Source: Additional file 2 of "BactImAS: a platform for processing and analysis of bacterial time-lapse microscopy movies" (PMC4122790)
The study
The authors present software for semi-automated outlining and tracking of single bacteria in time-lapse movies, and test it on Mycobacterium smegmatis grown in a custom-made microfluidic device.

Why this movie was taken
It is the phase-contrast channel of a test recording, the channel used for outlining and tracking cells. The strain is an icl reporter: GFP serves as a proxy for ICL production and DsRed2 is expressed constitutively. Both were recorded in separate channels, so neither is visible here; this movie is a single grey-scale panel with no colour reporter. Cells were imaged every 10 min. Flow medium contained glucose for the first 29 h, then glucose was replaced with acetate; a red label at top left names acetate. The red clock at bottom left runs from 00:00 to 36:30 h. There is no scale bar; the paper gives a pixel size of 0.129 µm for its images, but whether this file keeps that scale is not stated.

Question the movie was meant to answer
How do the size, shape, number and arrangement of the cells change over time, before and after the medium change, and how well can individual cells and divisions be followed in phase contrast?

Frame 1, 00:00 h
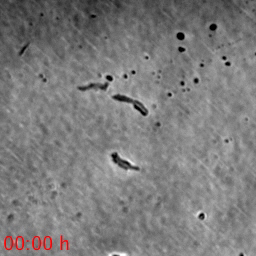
Mycobacterium smegmatis is a rod-shaped bacterium in a thick, waxy mycolic-acid envelope. From other work, it builds new wall at its poles rather than along its sides, usually faster at the old pole, divides at a septum near mid-cell, and in rich conditions doubles about every three hours. Daughters often stay attached, snapping into a V or sliding alongside each other, so a lineage tends to become a crowded patch. Here the cells are fed by flow, with glucose for 29 h and then acetate. Glucose enters through glycolysis, but growth on acetate alone requires the glyoxylate shunt, in which isocitrate lyase (ICL) spares carbon that the TCA cycle would release as CO2. The switch therefore tests whether cells keep growing while they remodel metabolism; phase contrast shows growth and division but not ICL reporter output.

At the start of glucose feeding the population is very sparse. Only a middle rod and a bent lower cell glow in the companion DsRed2 recording, so these are the two intact reporter cells. DsRed2 has single-cell width along the whole middle rod. The dark slab along one end, which looks like a second rod in phase contrast, is therefore probably non-fluorescent material stuck to its flank. The lower cell is thicker at its bend, where a second cell could hide. The irregular group beside the middle rod and the thin, isolated object carry no detectable DsRed2, so they are probably debris or dead cells that have lost their protein. One frame cannot show whether growth has begun.

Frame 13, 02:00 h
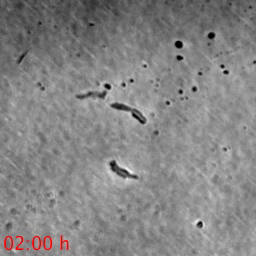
The cells are in a lag: over two hours of glucose feeding, neither the middle rod nor the lower cell measurably lengthens, and no new septum or separation appears. At a doubling time of about three hours, each should have grown by more than half, which would be easy to see, so polar wall synthesis is either stalled or very slow. Probably the cells are still adjusting after being loaded into the device, rebuilding ribosomes and envelope-synthesis capacity before elongation resumes, especially if they came from a dense or starved culture. Both still hold bright DsRed2 in the companion recording, so they have not lysed, though phase contrast alone could not tell a lagging cell from a dead one.

The rods and round bodies shift together, which is stage drift rather than movement by the bacteria. The irregular group and the thin object have not changed either, as expected if they are debris or dead cells.

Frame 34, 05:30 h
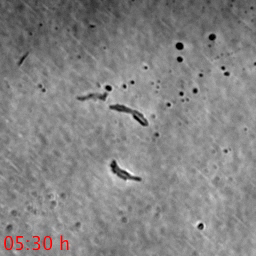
The lag is ending for both living cells. Measured against the round bodies, which cancels stage drift, the middle rod and the lower cell each lengthen by a little over a tenth in 3.5 hours, with nothing measurable until about 2:40-3:00. The gain is gradual and appears at both tips of each cell in similar amounts. This fits new wall being inserted at the poles. It argues against these cells being dead. Growth is still far below one doubling in three hours, so the cells are probably still rebuilding biosynthetic capacity.

The irregular group and the thin isolated object have not lengthened; without DsRed2 they are probably debris or dead cells, not cells in a longer lag. No cell has visibly divided or separated.

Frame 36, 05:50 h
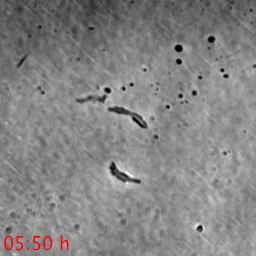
The cells are still in the slow phase of leaving lag, and 20 minutes adds no clear growth. Once stage drift is removed, the tips of the middle rod and the lower cell sit where they were to within about a percent, which is close to the measuring error. Cells doubling every three hours would have lengthened by about 8% in this time, so polar wall synthesis has not yet reached full speed. The earlier pace, a little over a tenth in 3.5 hours, predicts only about 1% here, too little to see, so this does not mean growth has stopped.

No new septum or separation appears, and the irregular group and thin object are unchanged. The cells fade from view at 05:40 because focus is lost, not because they lyse or leave; their unchanged arrangement afterwards lets each be followed across the gap.

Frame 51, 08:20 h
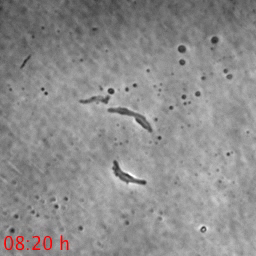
Both living cells are now growing faster. After correcting for drift, the middle rod and the lower cell each lengthen by about 10-13% in 2.5 hours, compared with slightly more over the previous 3.5, so envelope synthesis is probably gaining capacity. The gain is steady, and both ends of each cell contribute. The notch where the dark slab begins along the middle rod stays almost fixed while the tips advance. If the slab is stuck to the cell's wall, that supports polar insertion rather than stretching along the sides. The rod's narrow tip now projects beyond the slab, because the cell grows and the non-fluorescent slab does not.

Growth remains well below a three-hour doubling, and no separation or clear septum appears. The irregular group and thin object still have not lengthened in the same medium, consistent with debris or dead cells. The rods' final paling is defocus, since the round bodies pale too.

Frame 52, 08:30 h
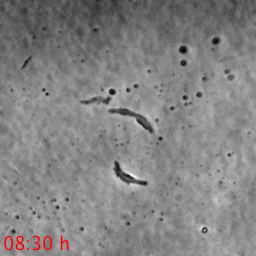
Ten minutes brings no resolvable growth, division or separation. Relative to the round bodies, the tips of the middle rod and the lower cell hold their positions to within measuring error. This does not mean elongation has paused: at the recent pace of roughly a tenth in 2.5 hours, polar wall synthesis would add only about 1% here, and even a three-hour doubling only about 4%. The slab stays stuck to the middle rod's flank with the growing tip free beyond it. The irregular group and thin object are also unchanged.

The rods darken slightly, but so do the round bodies, including those far from any rod. That is focus partly returning, not cells gaining mass, and it supports the earlier reading that their paling was not lysis.

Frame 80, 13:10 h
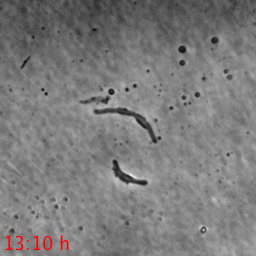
The middle rod has left lag, while the lower cell is stopping. After drift correction, the middle rod lengthens end to end by nearly half in 4 h 40 min. The tip away from the slab roughly doubles its speed over the interval; the tip beyond the slab advances throughout and also speeds up, curving past a round body. The notch at the slab and the thickening within the rod barely shift, so sidewalls are not stretching and polar insertion remains the best explanation. In the companion DsRed2 recording the whole length is still one continuous fluorescent rod, about twice its starting length, with no visible separation.

Doubling at this average pace would take about eight hours. The lower cell gains only about 5-7%, mostly early, so its earlier match with the middle rod did not last. Its DsRed2 signal meanwhile rises by more than half, so it is probably still making protein and has uncoupled synthesis from elongation; it is not simply dead. The irregular group and thin object remain unchanged. With both cells sharing the glucose medium, the divergence probably reflects each cell's own condition.

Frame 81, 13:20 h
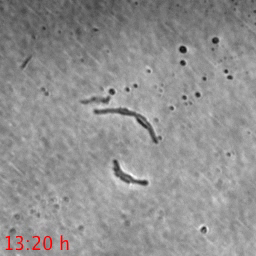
Ten minutes is too short to show clear growth, and no cell divides or separates. After drift correction, the middle rod's two free tips are each at most slightly farther out, a total gain of no more than 1-2%. That is what its recent eight-hour doubling pace predicts, but it is also close to measuring error. The lower cell's tips have not moved measurably, consistent with its near-stall.

A change in focus shows a pale seam along the lower cell, which could suggest a second cell against its outer flank. The bumps on that flank lie mostly outside the DsRed2 signal in the companion recording, so attached non-fluorescent material explains them at least as well. In the middle rod the dark slab ends where it did before, while the fluorescent rod runs past it. The irregular group and thin object only lose contrast, as nearby round bodies do, so this is not lysis.

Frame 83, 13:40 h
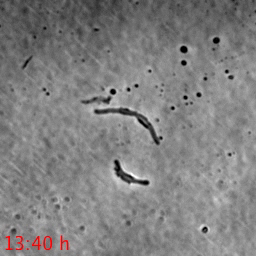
The middle rod keeps elongating at its two free ends, while the lower cell stays arrested. After drift correction, the middle rod's length rises by about 2.5-3% in 20 minutes, close to what an eight-hour doubling predicts. The gain continues in the same direction as the previous step, which makes that marginal reading more credible. The tip beyond the slab contributes most, pushing farther past the round body beside it; the other tip adds less, near measuring error. The notch holds its place, again consistent with polar wall insertion. The dark slab stays the same length, as expected of attached material that is not a growing cell.

The lower cell's tips, the irregular group and the thin object have not lengthened. With sharper focus, small bumps still show along the lower cell's outer flank; attached debris or local envelope damage could explain them. No division or separation is visible. The general darkening is focus, since round bodies darken too.

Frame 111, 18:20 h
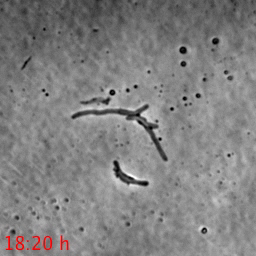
The middle cell divides at last, twice within this interval, and the daughters slide past each other. At about 14:10-14:30 the rod becomes stepped near its middle, and in the companion DsRed2 recording its continuous fluorescence breaks into two offset rods there. One freed inner pole grows into a side arm at this central junction; the other emerges beneath the junction later, by about 17:00, and runs back along its sister. By about 15:30 a second step appears beside the slab, in the daughter on that side, and another short end grows out there. One fluorescent rod has thus become at least three. Slipping past one another at new poles explains the branched look better than true branching.

After drift correction, both outer tips advance steadily and end-to-end length rises by about half in 4 h 40 min. The new poles add more, so total growth is faster, nearer a six-hour doubling.

The lower cell still has not lengthened, although its DsRed2 keeps brightening, so it is arrested but still makes or matures protein. The irregular group and thin object remain unchanged.

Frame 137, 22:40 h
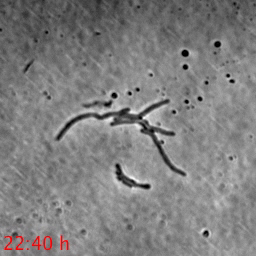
The middle lineage keeps dividing, and it is growing faster. Its long left rod becomes stepped by about 20:30 h, between the outer tip and the central junction, and two inner ends then slide past each other, making an overlap. A finished septum that has split explains this, each daughter then extending its new pole; it follows the two separations seen near 14:10-14:30 and 15:30. Another inner end emerges beside the overlap nearer the opposite tip. With about eight ends visible, at least four rods are present. The authors' annotated outlines divide the same lineage into eight or nine cells, so several finished septa are probably not yet visible as separations.

After drift correction, both outer tips, the side arm and the ends beside the overlaps all advance. The lineage's area rises by roughly 70% in 4 h 20 min, a five-to-six-hour doubling. The outer rods also bend and one kinks; the kink may mark a division site, or adhesion and crowding may buckle the rod.

The lower cell, irregular group and thin object remain unchanged in length, so only one lineage is expanding on glucose.

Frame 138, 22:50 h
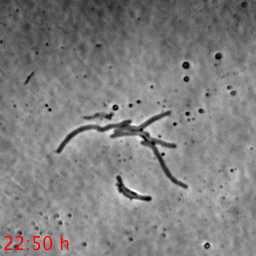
The middle lineage probably keeps elongating at several poles, but 10 minutes is barely enough to show it. After drift correction, both outer tips, the two side arms and two of the inner ends beside the overlaps each appear slightly farther out. Any one of these steps is close to measuring error. Their shared outward direction, adding up to roughly 1-2% of the lineage's visible length, fits the recent five-to-six-hour doubling, which predicts about 2%. The kink and the crossings hold their places, so the rods remain stuck together while new wall is probably added at their ends. No new separation or septum is visible, though the overlaps could hide one.

The lower cell's tips have not advanced. The small bumps on its outer flank look more distinct, but the round bodies also change appearance, so focus explains this better than budding or fresh damage. The irregular group and thin object are unchanged.

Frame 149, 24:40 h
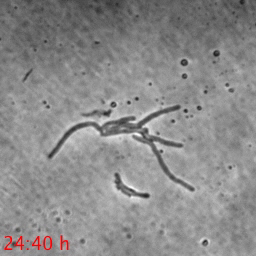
The middle lineage keeps elongating on glucose, and its long outer rod has probably divided at the kink. The bend sharpens gradually, and by 24:40 h the inner stretch looks offset from the outer rod and meets it at an angle. The authors' annotated outlines also place a cell boundary at this kink. In other work the V-snap itself takes about 10 ms (PMC4999543), so the slow sharpening is not the snap; more likely the daughters stayed hinged there and were turned as they lengthened and met their neighbours. A neighbour's pole now also reaches this spot, so pushing probably contributes.

After drift correction, both outer tips, both side arms and several inner ends advance steadily, adding about a fifth to visible length in 1 h 50 min. That is roughly a six-hour doubling, so growth has neither sped up nor slowed clearly. On the lower outer rod, the bend stays put while the stretch beyond it lengthens markedly, strong support for polar wall insertion.

The lower cell remains arrested, and the irregular group and thin object are unchanged.

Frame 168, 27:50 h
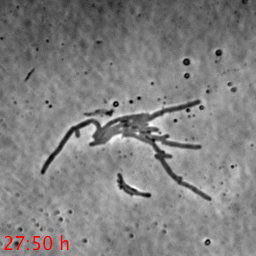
The middle lineage goes through a burst of cell separation on glucose. The lower outer rod becomes notched at about 25:40-25:50 h, and paired inner poles then emerge and cross, one on each side; a round body beside the rod adds to that knot, but the offset also shows in DsRed2. By about 26:00 h a stub also grows from a new bend in the opposite outer rod. The side arm becomes stepped, and a smaller bump marks the lower rod's older bend. Probably septa split, the daughters tilt or slip past each other, and each then extends its new pole. True branching is less likely, because breaks in the rod's line accompany most stubs.

At the earlier kink, a separate pole now projects well past the outer rod's inner end, so two distinct cells meet there.

The outer tips advance by similar amounts, and the lineage grows by roughly 40% in 3 h 10 min, still about a six-hour doubling. Cells slide alongside each other and fill the central gaps, hiding individual borders. The lower cell remains arrested, and the irregular group and thin object are unchanged.

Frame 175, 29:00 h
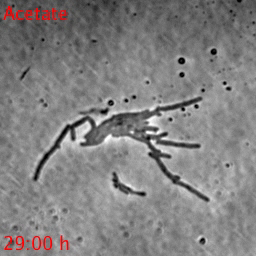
The middle lineage is still finishing its glucose-era division burst as acetate arrives, so nothing here yet reports on acetate. The label appears at 28:50 h, and full medium exchange around the cells may take longer. Metabolic remodelling would probably take longer still to affect length; the companion GFP recording shows no rise in the icl reporter yet.

After drift correction, all four outer tips advance. Those of the kinked outer rod and the rod at the lineage's opposite upper end move about twice as far as the lower one, so growth is no longer even, though pushing by crowded neighbours could contribute. The stub at the outer rod's bend lengthens by more than half, as expected of a new pole. A fresh bump appears farther along that rod by 28:40 h, probably another division site. Between 28:50 and 29:00 h, the arch joining this rod to the patch becomes a sharp corner, consistent with V-snapping, although buckling is possible. Inner gaps keep closing, making individual cells harder to follow.

The lower cell remains arrested, and the irregular group and thin object are unchanged.

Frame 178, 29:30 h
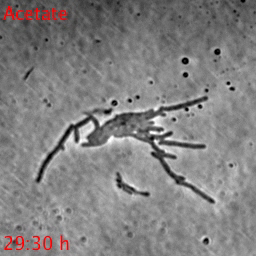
The middle lineage keeps elongating for at least 40 minutes after the acetate label appears, with no visible diauxic pause. After drift correction, all four outer tips advance, the upper right rod's at least as far as any other, and several shorter ends extend too. The visible gain is roughly 5%, close to the earlier six-hour doubling. In the companion recording the icl reporter's GFP has not yet clearly risen above its low glucose level, so this growth does not rest on newly made reporter. Residual glucose, stored carbon, or a basal supply of ICL and acetate-activating enzymes could sustain it, and 30 minutes is too short to detect a modest slowdown.

The bump on the kinked outer rod grows steadily into a distinct stub, strengthening the idea that a division there freed a new pole. The older stub also lengthens, and a pole at the same end of the patch pushes outward. The sharp corner persists and now touches the irregular group, so their borders will be harder to trace.

The lower cell, irregular group and thin object show no growth.

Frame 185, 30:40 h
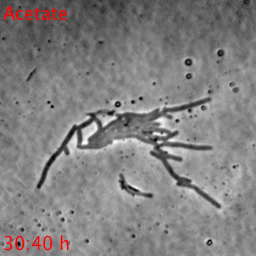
The middle lineage keeps elongating nearly two hours after the acetate label appeared, and its icl reporter switches on. In the companion recording GFP starts to rise between about 29:30 and 29:50 h and has roughly tripled in the outer left rod by 30:40, so the growing cells are now responding to acetate. After drift correction, three outer tips advance and the lineage grows by roughly 15% in 70 minutes, close to the earlier six-hour doubling. GFP reports ICL production, not flux, so residual glucose or stored carbon could still contribute.

The upper right rod behaves differently. It advanced as fast as any tip until about 29:30, then stopped abruptly, and its GFP rises much less than its neighbours'. It has probably entered a lag of its own, having failed to induce ICL in time.

Inner poles are especially active. The newer stub on the kinked outer rod lengthens steadily, while the older stub and a patch pole grow toward each other and meet by about 30:20 h. That right angle is a contact, not a division. On the lower rod, the poles at the older bend pass farther alongside each other, strengthening the case for a completed division.

The lower cell still does not grow or raise GFP.

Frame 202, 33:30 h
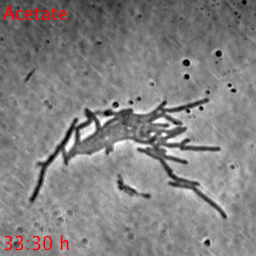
The middle lineage keeps growing and separating nearly five hours after the acetate label appeared, and its icl reporter keeps climbing. GFP in the outer rods is now about five times its glucose level in the companion recording, so the growing cells are probably using acetate through the glyoxylate shunt. After drift correction, three outer tips and most inner poles advance steadily. The lineage grows by about 35% in 2 h 50 min, a six-to-seven-hour doubling, perhaps slightly slower than on glucose.

The lower-left outer rod bends gradually from about 31:00, is clearly angled by about 31:50-32:00 h, and sprouts a short inner pole there by 32:10-32:30. Its daughters were probably already divided and hinged at the bend; the gradual bending is too slow to be the snap itself. A similar stub emerges along the middle right rod, and another pole protrudes from the patch's lower edge. The patch pole slides past the older stub to reach the newer one, confirming that their right angle was contact.

The upper right rod's tip remains stalled while neighbouring poles extend. Its GFP stays flat and low, while its DsRed2 brightens steadily, so it still makes protein without elongating: it is alive but not induced. The lower cell and thin object remain unchanged; crowding now obscures the irregular group.

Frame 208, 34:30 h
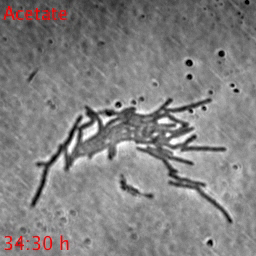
The growing cells of the middle lineage keep elongating and separating more than five and a half hours after the acetate label appeared, with no sign of a delayed arrest. After drift correction, most visible poles advance by similar amounts and visible length rises by roughly a tenth in an hour, again about a six-to-eight-hour doubling. With the icl reporter high in these cells in the companion recording, acetate carbon is probably now supporting both wall synthesis and division.

One new separation is fairly clear. The lower right rod, continuous at 33:30 h, becomes stepped above its older junction by about 34:00 h, and two inner poles then extend past each other. The left outer rod develops a small offset partway along, possibly another division. The lower-edge pole lengthens markedly, and several young inner poles grow at least as fast as the outer tips, so any old-pole advantage is not obvious here.

The upper right rod's tip remains stalled and its icl reporter low, while its DsRed2 keeps rising. The lower cell remains arrested, and the thin object is unchanged.

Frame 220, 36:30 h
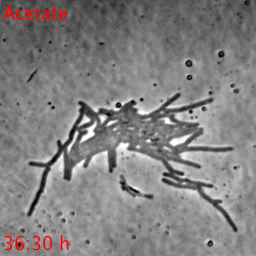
The growing cells keep elongating and dividing through the end of the recording, more than seven and a half hours after the acetate label appeared. After drift correction, most free poles advance steadily, and visible length rises by roughly a fifth to a quarter in two hours. That is still about a six-to-eight-hour doubling, so probably a modest slowdown at most. Their icl reporter is now about eight times its glucose level in the companion recording, so acetate carbon through the glyoxylate shunt is probably sustaining wall synthesis.

The left outer rod's small offset becomes a projecting stub, making division there likely. The lower right outer rod develops a bump and step by about 35:20 h, which lengthens into another stub, probably a freed new pole. A second end also emerges beside the lower-edge pole.

Central gaps narrow as cells pack together, so individual tracking by eye now works only at the rim. The upper right rod gains a few percent at most, which pushing could explain, but its GFP roughly doubles over the last hour or so, so it may be starting a delayed switch to acetate. The lower cell remains arrested with low GFP, and the thin object is unchanged.

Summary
*M. smegmatis* rods elongate by adding wall at their poles, split at septa, and stay adherent, so one lineage becomes a tangled patch. Only two objects are intact reporter cells: the companion DsRed2 recording shows one middle rod and one bent lower cell. The irregular group and thin object lack DsRed2 and never grow, so they are probably debris or dead cells. On glucose, neither cell grew for over 2 h. By 5:30 both were lengthening slowly. The lower cell gained about a third in all, nearly all of it by 13:10, and then stopped.

The middle rod accelerated from roughly an eight-hour doubling around 13 h to five or six hours by 22:40. Its tips advanced while inner landmarks stayed fixed, supporting polar growth. It first divided at about 14:10–14:30, after doubling its length, again near 15:30 and 20:30, and a burst of separations followed around 26–29 h, as bends, steps and stubs exposed new poles. After the acetate label appeared at 28:50, the lineage kept elongating and separating to 36:30, at a six-to-eight-hour pace. In the companion recording its icl reporter began to rise between 29:30 and 29:50 and reached about eight times its glucose level, so acetate metabolism through ICL probably supported this.

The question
The movie answers it partly. Size and arrangement are clear: two cells at 00:00, modest end growth at 08:30, a branched-looking chain at 22:40, a patch with long outer rods at 29:00, and a crowded fan with about twenty visible ends at 36:30. Individual rods remain straight or gently curved between bends. The medium change caused no arrest or shape change in most cells, and at most a modest slowdown, which fits other work in which this species grew on acetate about as fast as on glycerol (PMC5506092). One outer rod did stop.

Cell number is not recoverable by eye. Septa are rarely visible, so divisions are inferred late from steps and stubs, and non-fluorescent material on a cell's flank looks like a sibling. The authors' semi-automated outlines, some hand-corrected, go from one cell to about eight or nine at 22:40 and roughly seventy at 36:30. Free outer rods can be followed throughout, but cells inside the patch cannot by 29:00, and by 36:30 tracking by eye works only at the rim.

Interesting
Regrowth can abort without killing the cell. The lower cell stopped elongating near 13:10, yet its DsRed2 more than doubled between about 08:30 and 22:40. From about 18 h it paled in phase contrast while the round bodies did not, and after 29 h it lost about a third of its DsRed2. This could be a block in wall synthesis followed by slow loss of mass. The arrest and the paling are clear; their cause is not. A membrane-integrity dye and a return to glucose would test it.

Most of the lineage showed no diauxic pause, although GFP rose only 40–60 min after the label. Basal ICL, residual glucose or stores could have bridged the gap, and GFP maturation may delay the signal. A tracer dye would time medium exchange; an *icl* mutant and a no-carbon control would separate the explanations.

One cell lagged alone. The upper right rod grew as fast as its relatives until about 29:30, then stopped. Its icl reporter stayed low and its DsRed2 kept accumulating, until GFP began to climb in about the last hour. The stall and the weak induction coincide, but which causes the other is unknown; pole age or local damage could underlie both. Following it longer, and repeating the switch with many lineages in uncrowded channels, would show whether late inducers resume growth.

